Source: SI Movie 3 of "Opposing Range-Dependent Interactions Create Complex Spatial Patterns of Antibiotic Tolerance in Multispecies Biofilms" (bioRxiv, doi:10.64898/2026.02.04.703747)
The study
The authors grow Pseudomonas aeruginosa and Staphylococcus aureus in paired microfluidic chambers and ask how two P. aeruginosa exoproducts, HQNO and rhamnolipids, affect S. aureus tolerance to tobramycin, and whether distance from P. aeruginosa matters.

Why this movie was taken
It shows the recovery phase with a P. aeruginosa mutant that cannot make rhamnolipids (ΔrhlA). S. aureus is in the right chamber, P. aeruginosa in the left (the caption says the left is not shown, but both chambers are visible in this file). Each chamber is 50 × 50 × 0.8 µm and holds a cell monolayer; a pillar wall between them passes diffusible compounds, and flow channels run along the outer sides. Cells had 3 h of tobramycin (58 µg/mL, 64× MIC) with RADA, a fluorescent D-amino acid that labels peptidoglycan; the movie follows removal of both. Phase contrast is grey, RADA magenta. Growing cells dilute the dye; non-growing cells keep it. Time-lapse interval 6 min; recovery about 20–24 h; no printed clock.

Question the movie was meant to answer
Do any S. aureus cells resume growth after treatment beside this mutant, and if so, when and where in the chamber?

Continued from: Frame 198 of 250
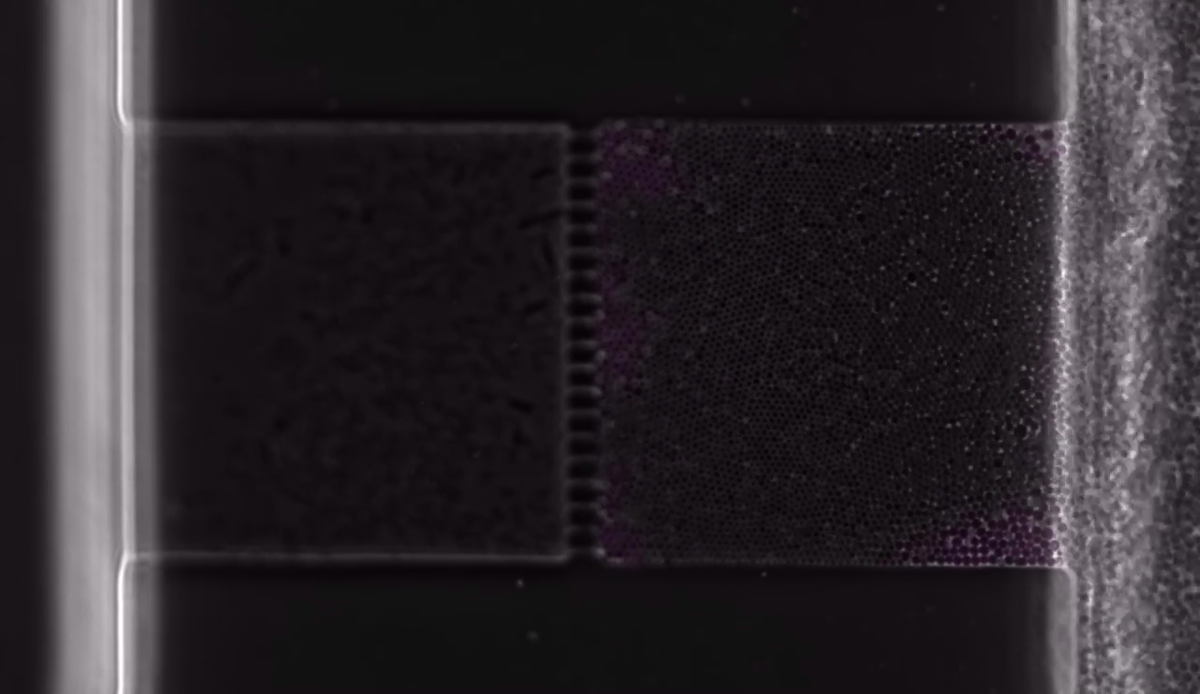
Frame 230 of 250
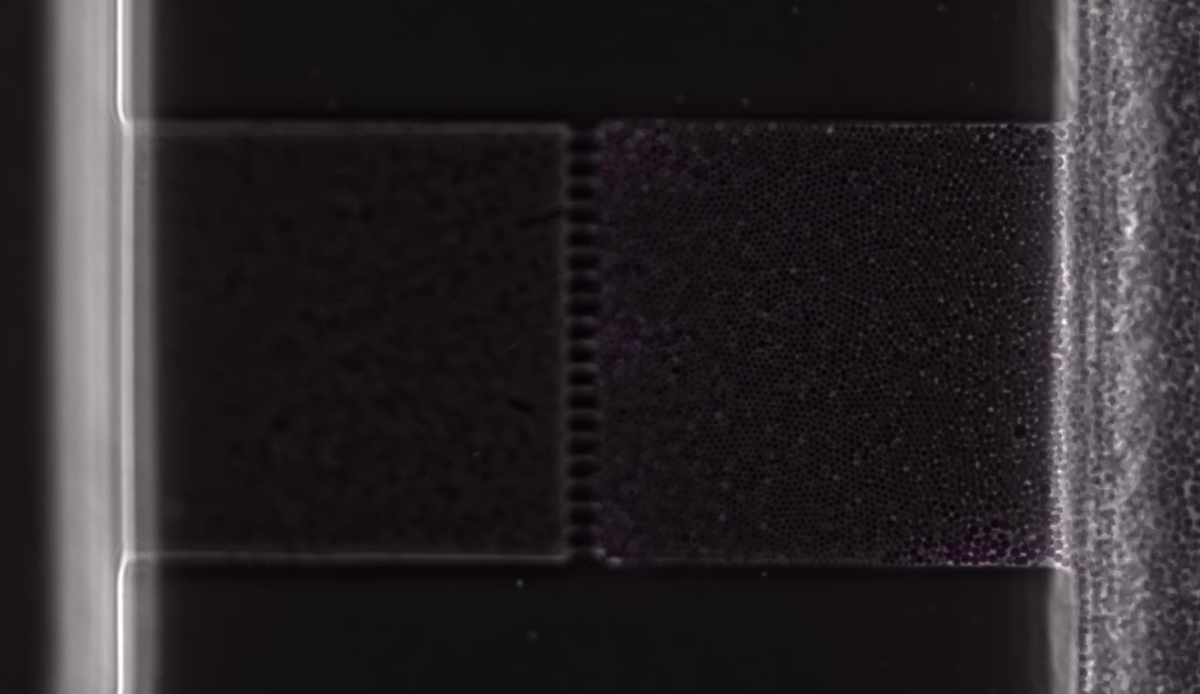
S. aureus progeny are now breaking into the last refuges of RADA-rich cocci, by about 22.9 h. The upper corner cluster loses nearly all its label during this interval, although a few enlarged cocci remain along that edge. The lower cluster thins and becomes speckled, with RADA-poor cells between the labelled ones, as if lineages are working into it or pushing its members out. Corner shelter therefore delayed removal rather than preventing it. The shrinking label does not show that these cocci revived; displacement, lysis and slow loss of labelled wall also fit.

Along the pillar wall, the broad patches shrink to three faint, grainy remnants, in the two corners and at mid-wall. Cells about 8 µm from the pillars now move outward at about 2.4 µm/h, twice as fast as before, so growing progeny are probably replacing and diluting the labelled cocci there. The remaining wedged coccus at the opening still holds its place, probably stuck and non-growing.

The channel biomass keeps rearranging without clear net expansion. P. aeruginosa loses several of its last distinct rods beside the pillars and shows no regrowth.

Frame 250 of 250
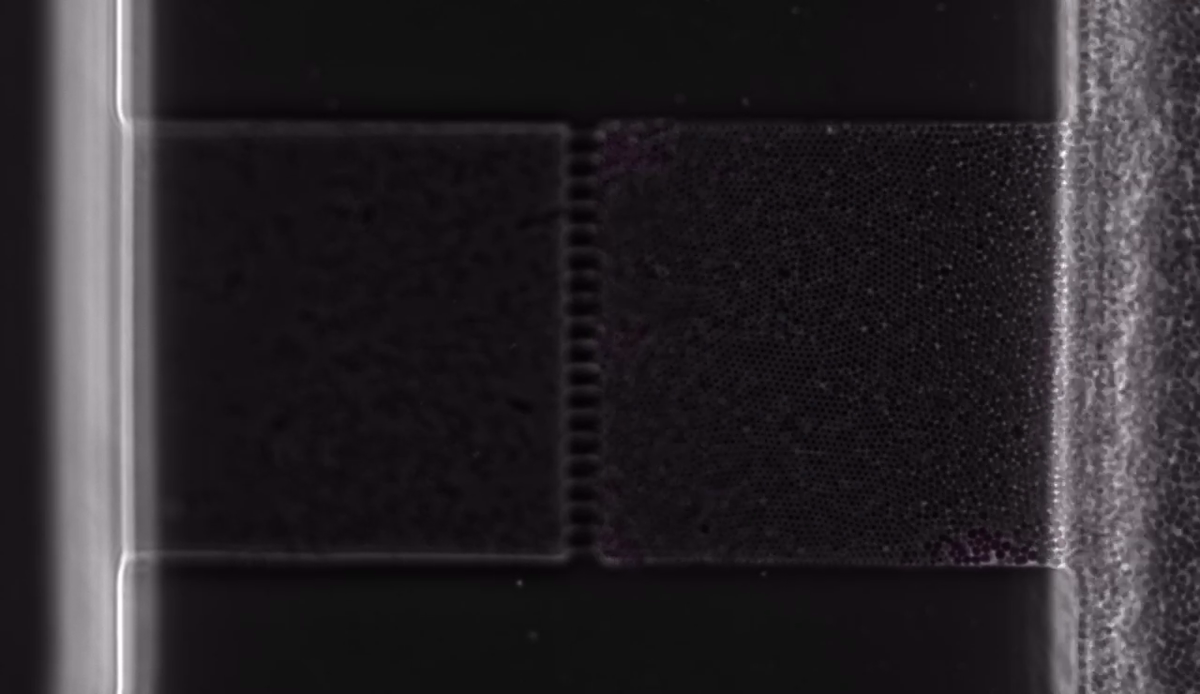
S. aureus ends the recovery, at about 24.9 h, with RADA-poor progeny filling almost the whole chamber, so at least some cocci survived tobramycin beside the ΔrhlA mutant. The upper outer corner loses most of its remaining enlarged cocci by about 24 h, leaving small, regularly packed progeny. The lower cluster contracts toward a compact core of enlarged, labelled cells, probably still dead or arrested, as neighbours erode its margins. The wedged coccus stays put.

Along the pillar wall, label weakens in all three remnants and stays strongest in the upper corner. Cells about 8 µm from the pillars now move outward at about 3.4 µm/h, so growth beside P. aeruginosa is still picking up and late dilution is likely. The monolayer was already expanding outward in the first hours, and discrete clones became clear between about 4 and 7 h, near P. aeruginosa as well as mid-chamber. Label stayed longest in the first few micrometres beside the pillars, so proximity may have delayed recovery, although poorer medium supply deep in the chamber could do the same. One chamber cannot assign survival to either exoproduct.

The channel biomass only rearranges, and P. aeruginosa shows no regrowth.

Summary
S. aureus and P. aeruginosa ΔrhlA exchange diffusible products across the pillars while each is fed from its own channel. RADA in the peptidoglycan records growth history: dividing cocci dilute it, while arrested or dead cocci keep most of it. At 0 h the S. aureus monolayer is labelled throughout, but its middle band already streams toward the opening, at 8–10 µm/h some 37 µm from the pillars, probably because many cocci are still growing. A faint dim band appears by about 1.8 h and becomes a label-poor sector by 4.1 h. The outflow slows until about 3 h, then separate dark clones, some near the pillars, become clear between about 4 and 7 h and merge by 10.1 h as the outflow accelerates. Progeny hold nearly all of mid-chamber by 13.3 h. Label lasts longest along the pillar wall and in the outer corners; by 24.9 h little remains beyond faint wall patches and one lower-corner cluster, and cells near the wall are moving outward faster than before. P. aeruginosa loses label and distinct rods, leaving a sparse group by 10.1 h and no visible regrowth.

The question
Yes: S. aureus grows beside ΔrhlA, and the movie answers this clearly. Frames 42, 70 and 102 show label-poor areas appearing, multiplying and merging as labelled neighbours are pushed out. Without P. aeruginosa (SI Movie 2, about 9 h), label also falls by about half, but no clone appears and cocci move only about 1 µm/h or less, so clones and outflow, not fading, are the evidence. When: outward expansion is present from the first frames, so the movie cannot date a restart or separate it from growth that never fully stopped; discrete clones are clear at 4–7 h. Where: first through mid-chamber, with islands within about 10 µm of the pillars by about 5–6 h; wall and corner cocci keep label longest (frames 102–250). Medium supply and flushing also vary with position, so proximity to P. aeruginosa cannot be isolated. Beside wild type (SI Movie 1), only about three clones are visible by 7 h, and roughly half the chamber is label-poor at 13 h, against about 80% here. That fits rhamnolipids reducing survival, but one chamber of each, with different P. aeruginosa density, cannot establish it.

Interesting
Cocci that keep RADA in the lower outer corner enlarge slowly: their spacing rises from about 0.9 µm to 1.1 µm over 20 h, while progeny stay near 0.85–0.9 µm. They may expand without dividing, or swell as they die, so retained label need not mean complete inactivity. I am fairly sure of the size change, less of its cause. Segmenting cells over time, with a membrane-integrity dye and a second D-amino acid pulse, would test this.

P. aeruginosa deteriorates for hours after drug removal. Many rods lose contrast where they lie and leave pale outlines, which favours lysis, although early gaps toward the opening could include detachment. Wild-type P. aeruginosa also declines in its movie, so the loss is not peculiar to ΔrhlA. Delayed killing or toxic S. aureus products could cause it. Viability staining, an untreated control and a chamber without S. aureus would help.

S. aureus expands from the start, slows until about 3 h, then accelerates as clones grow. Many treated cocci may grow briefly and then stop while a tolerant minority takes over; mechanical relaxation could add to the early motion. Near the pillars, growth speeds up late, when few P. aeruginosa rods remain, so falling HQNO might release respiration, but this is only a correlation. Tracking single lineages, and supplying constant HQNO or using a pqsL mutant that lacks it, would separate these.

